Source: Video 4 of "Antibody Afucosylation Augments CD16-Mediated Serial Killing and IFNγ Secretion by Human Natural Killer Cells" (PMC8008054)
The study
The authors coat human B-cell lines with an anti-CD20 antibody, either normal IgG1 or a version lacking fucose (anti-CD20-AF), which binds the NK cell receptor CD16 more strongly. They film primary human NK cells with these targets and compare contacts, target death and detachment.

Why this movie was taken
It is one of the example sequences of individual NK cell-target encounters. The targets are 721.221 cells coated with anti-CD20-AF, mixed with NK cells at one NK cell to three targets, most likely in fibronectin-coated microwells (the text places this video with the microwell experiments). NK cells (Calcein Red-Orange) are shown in blue, targets (Calcein Green) in green and dead cells (To-Pro-3) in red, over brightfield. Single enlarged region, confocal microscope, 20x objective, one image every 3 min; the printed clock runs from 00:00 to 01:36 (h:min). No scale bar is visible in the two frames seen.

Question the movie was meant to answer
When NK cells meet coated targets, which cells touch, for how long, and do any targets die, and when?

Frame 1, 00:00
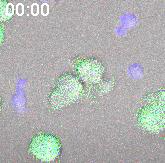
Primary NK cells are searching among 721.221 B cells whose CD20 is coated with afucosylated antibody, and no killing contact has formed yet. Three NK cells, marked by Calcein Red-Orange, all lie clear of the targets. Two are elongated with a narrower extension, the shape of a polarised, crawling lymphocyte, while the third is compact and round, so probably less motile at this moment.

The targets hold Calcein Green, which only an intact membrane retains, and none shows convincing To-Pro-3, a DNA dye that enters once the membrane fails. They therefore look alive, although the central cluster is dimmer and more irregular than the solitary target, with small, faint lobes beside its larger cells. These could be blebs, a damaged cell or out-of-focus neighbours.

From other work, CD16 on the NK cell binds the antibody's Fc part and signals through ITAM-bearing adaptors. The NK cell then tightens its adhesion, polarises its lytic granules and releases perforin and granzymes into the synapse. 721.221 cells lack most HLA class I, so they inhibit NK cells poorly even without antibody. The movie can show who touches whom, for how long, and whether calcein loss and To-Pro-3 entry follow; alone, it cannot separate CD16-driven from natural killing.

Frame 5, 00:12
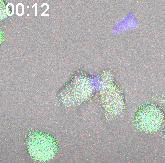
The first conjugate has formed: the compact, round NK cell reaches the nearer target of the central pair by about 00:03 and stays on it. It loses its round shape and draws out a thin tail, then shifts from the target's outer flank to the cleft, where it now sits wedged between both B cells. It probably migrated over the target surface, although the targets also turned. My guess that this cell was the less motile one was wrong.

Persistent attachment for about 9 min fits adhesion strengthened by CD16 binding the coat, probably with LFA-1, but granule delivery cannot be seen. Contact with the second target looks likely, though overlap could mimic it.

Both targets still hold calcein and show no clear To-Pro-3, so neither membrane has failed. Their small lobes moved and reshaped within minutes, favouring live protrusions over damage. Elsewhere, one NK cell crawled out of view, and another keeps changing shape without touching a target.

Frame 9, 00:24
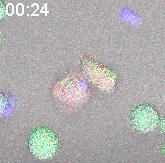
The NK cell now appears to be killing both B cells of the pair, which it reached one after the other. The neighbour, touched first at about 00:03, takes up To-Pro-3 faintly by 00:15–00:18, some 12–15 min after contact, but keeps much of its calcein, so its leak is probably partial. By 00:18 the NK cell has settled on the second B cell, the main target from here, and at 00:21 it lies clear of the neighbour.

The main target, reached only at about 00:12, stops being elongated and rounds up by 00:18. By 00:21 it has broadened and lost most of its calcein as To-Pro-3 signal rises, and by 00:24 it is irregular and lobed. Its membrane therefore fails about 9–12 min after contact. Rounding and spreading just before dye entry fit perforin damage with cytoskeletal collapse and swelling, though granzyme-driven apoptosis could add the late lobes.

The order of leaking follows the order of contact, so one NK cell probably hit both in quick succession, though earlier damage to the neighbour is possible.

The NK cell keeps its own dye and stays on the dying main target, in the cleft again by 00:24, so death has not yet triggered detachment. Calcein-bright targets without NK contact remain intact. At the field's edge, another NK cell now abuts a target.

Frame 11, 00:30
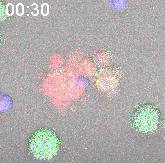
The main target has passed from leaking to complete membrane failure. Between 00:24 and 00:30 To-Pro-3 rises throughout its body, little calcein remains, and it spreads into broad, balloon-like lobes. Lobes this large suggest membrane lifting off a failing actin cortex as water enters, after perforin damage. To-Pro-3 fills the lobes too, so it probably binds cytoplasmic RNA or DNA released from the nucleus. Granzyme-driven apoptosis may contribute; shape alone cannot tell.

The neighbour follows more slowly although it was touched first: it changes from an elongated cell to a rounded body with a separate lobe, loses calcein and gains moderate To-Pro-3. Its leak began earlier but progresses less, which fits a smaller perforin dose before the NK cell shifted to the main target, though earlier damage remains possible.

The NK cell stays against the main target, about 18 min after reaching it and 27 min after first touching the neighbour, and is compact again. To-Pro-3 overlaps only its target-facing side, so this is probably target material rather than NK death. Untouched targets stay calcein-bright. At the field's edge, the other NK cell rounds up as its target leaves view, so their contact cannot be judged.

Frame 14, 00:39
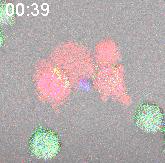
The neighbour now completes the slow membrane failure that began around 00:18, so both B cells of the pair are dead. Its To-Pro-3 climbs steadily from 00:30 and fills its body and enlarging lobe by 00:36–00:39, leaving only traces of calcein, while a small bleb appears on its far edge. The main target went from first clear leak to full staining in under 10 min; the neighbour took about 20. A smaller first perforin dose, partial membrane repair or a later second hit could each explain this delay.

The main target's separate lobes give way to one broad, weakly stained dome beside a compact, brighter region, probably diluted cytoplasm ballooning away from the condensed nucleus.

The NK cell remains in the cleft 36 min after contact, touching the dome as the denser body draws away. It looks smaller, perhaps partly out of focus, but keeps its dye, and the To-Pro-3 overlap shrinks by 00:39, supporting survival. The other NK cells have left view, and untouched targets retain calcein.

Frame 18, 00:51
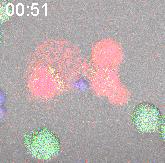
With both B cells dead, the remaining changes are probably passive: water enters and soluble contents dilute or leak out, with no metabolism left to oppose it. The main target's dome rounds out and its To-Pro-3 signal thins gradually, while the compact body beside it stays strongly stained. Bleaching should dim both, so the dome is probably a membrane ghost losing RNA-rich cytoplasm, with DNA retained in the nucleus. A narrow band of calcein persists along the nucleus's dome-facing side, perhaps trapped in organelles.

The neighbour follows the same path later: its large lobe swells into a sphere, its small far-edge bleb broadens, and To-Pro-3 becomes more even.

The NK cell stays in the cleft, now about 48 min after contact. It keeps its dye and stays roughly the same size, so shrinkage is not progressing. Killing has therefore still not released it; sustained CD16 binding to the remaining antibody coat could hold it there, though it may simply be resting. Other NK cells reappear at the field's edge without touching visible targets. All visible targets keep their calcein, but a third B cell, at the field's edge near the top of the main target, shows a faint rise in To-Pro-3 from about 00:45, perhaps an early leak.

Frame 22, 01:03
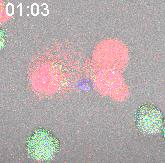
The third B cell, at the field's edge near the top of the main target, now appears to die in two steps. At 00:54–00:57 it still shows mostly calcein, with faint To-Pro-3 already mixed in, but by 01:00 To-Pro-3 fills its visible part and almost no calcein remains. A small leak therefore probably gives way abruptly to complete membrane failure within 3 min. A dead cell drifting into view could mimic this, but the same outline in the same place makes that less likely. Its killer cannot be identified, as no NK cell is seen touching it; the coated target just below it keeps its calcein.

In the main target, the dome's To-Pro-3 thins further and its outline breaks up, while the nucleus stays strongly stained. This supports a leaking ghost whose DNA is retained. The neighbour's large lobe swells slightly as its far-edge bleb draws back toward the body, probably as fluid and membrane redistribute passively.

The attached NK cell keeps its dye and stays beside the neighbour's body, about an hour after first contact. Another NK cell crawls near the dead main target at 00:54–00:57, then leaves without a lasting contact. Proximity to a corpse is therefore not enough to hold an NK cell.

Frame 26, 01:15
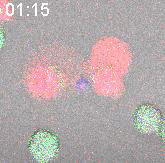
The dead B cells now redistribute their contents passively rather than swelling further, and the NK cell still has not left them about 72 min after first contact. The neighbour's large lobe expands while its far-edge bleb merges into the body by about 01:09–01:12, but its total projected area stays level. Fluid and membrane are therefore probably flowing from bleb to lobe, once the actin cortex no longer holds them apart, with little net water entry.

The main target's dome fades further, but its faint rounded outline persists. The break-up I noted at 01:03 was therefore probably weak signal, not a disintegrating ghost. Its nucleus stays strongly stained.

The NK cell barely moves relative to surrounding cells and keeps its dye, though more dimly. It lies about as close to the neighbour's body as it has since 00:39, so association persists, but closeness alone cannot show a working synapse; it may be held by the faint ghost membrane or simply be resting. A small To-Pro-3 spot overlaps it, probably target material, since the rest of the cell does not stain.

The third B cell remains To-Pro-3 positive, supporting its death, while the other visible targets keep calcein.

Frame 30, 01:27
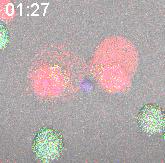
The neighbour is now following the main target into the late stage of lysis, in which swollen membrane and nucleus become distinct. Its lobe stays broad as the notch between lobe and body opens out by 01:24, and by 01:27 a denser To-Pro-3 body lies within one common, paler envelope. This probably shows retained nuclear DNA inside a ballooned membrane that no cortex now constricts; rotation of the corpse could also help hide the notch. Traces of calcein beside the nucleus suggest a trapped or bound residue, as in the main target, whose faint dome persists with little further change.

The NK cell remains between both corpses, about 84 min after first contact. It briefly lengthens at 01:24 and rounds up again, but does not crawl away. A thin gap opens between it and the neighbour's body from 01:21, so a firm synapse there now looks less likely, though the ghost membrane may still touch it. The To-Pro-3 spot noted at 01:15 is gone and its own dye persists, strengthening the case that its membrane is intact. Whether retained adhesion or simple inactivity keeps it there is unresolved. The third B cell remains To-Pro-3 positive, while other visible targets keep calcein.

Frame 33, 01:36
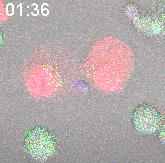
The encounter ends with one NK cell probably having killed two B cells and still lying between the corpses about 93 min after first contact. Its last displacement is shared by the corpses and surrounding cells, so it is not migration. By 01:36 it is less round and patchier, with some pinkish signal at its lower side. This could be target material or noise, but its dye persists, so there is no clear evidence of NK death.

The neighbour's lobe and body now share an almost smooth outline around the denser nucleus, supporting a swollen membrane without a working cortex. The main target's ghost changes little.

A new calcein-bright B cell enters from 01:30, and by 01:36 it is elongated with a faint NK-like cell at its tip. This may be a fresh conjugate, but it shows no clear To-Pro-3 and the movie ends too soon to judge. The other visible targets away from NK cells keep calcein, consistent with contact-dependent killing, although the third B cell's killer remains unseen.

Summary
NK cells patrol among antibody-coated B cells. From other work, CD16 binding to the coat triggers adhesion and the release of perforin and granzymes. Here, one NK cell reaches a first B cell (the neighbour) by about 00:03 and lies between it and a second (the main target) by 00:12. The neighbour shows faint To-Pro-3 by 00:15–00:18, and the NK cell then settles on the main target. The main target rounds up at 00:18, leaks clearly by 00:21 and is fully stained by 00:30, while the neighbour takes until about 00:39. Perforin damage probably starts both deaths, but granzyme-driven apoptosis may contribute, and neither molecule is seen.

The corpses then change passively. The main target balloons into a fading ghost beside a strongly stained nucleus. The neighbour swells until about 00:54, then redistributes its contents into one envelope by 01:27–01:36. The NK cell keeps its dye and stays between them to the end, about 93 min after first contact. A third B cell at the field's edge shows faint To-Pro-3 from about 00:45 and fills abruptly at 01:00, its killer unseen. Central-field targets without visible NK contact keep calcein.

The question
The movie answers partly. One NK cell clearly touches the neighbour (00:03) and then the main target (00:12–00:18). Both die: the neighbour leaks from about 12–15 min after contact and the main target from about 9–12 min, with complete staining by 00:39 and 00:30 (frames 00:15–00:39). The NK cell lies off the neighbour at 00:21 and back in the cleft by 00:24, then never leaves the pair (00:51, 01:15, 01:36), so association lasts at least 93 min, but a thin gap from 01:21 leaves true synapse duration uncertain. The third death (01:00) cannot be assigned to a killer, and the possible conjugate at 01:36 appears too late to judge. Without uncoated or normal IgG1 controls, the movie cannot attribute death or failed detachment to the afucosylated antibody.

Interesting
The NK cell stays near its victims for almost an hour after both have died. In other work, CD16 shedding helps NK cells detach, and blocking it left an NK cell attached to a dead target (PMC6122987). Strong CD16 engagement could hold this cell, or it could be exhausted or simply wedged. Its presence is certain, its cause is not. CD16 blockade or a shedding reporter, with an adhesion or calcium reporter, would test this.

The B cell touched first fails more slowly: about 20 min from first leak to full staining, against under 10 min for the one touched second. In other work, repeated CD16 stimulation lowers perforin release (PMC6122987), so the faster second death does not suggest exhaustion after one hit. The NK cell may have given the neighbour a smaller dose before moving on, or the neighbour may have repaired its membrane. The order is clear, but earlier damage to the neighbour is possible. Imaging granule release with a CD107a reporter and target calcium would count hits and reveal repair.

A band of calcein outlasts lysis beside the main target's nucleus, still visible at 01:36. It may be trapped in organelles, which would mean that some internal membranes survive. I am moderately sure of the signal and unsure of its location. Mitochondrial and ER markers, with single-dye controls for bleed-through, would test it.

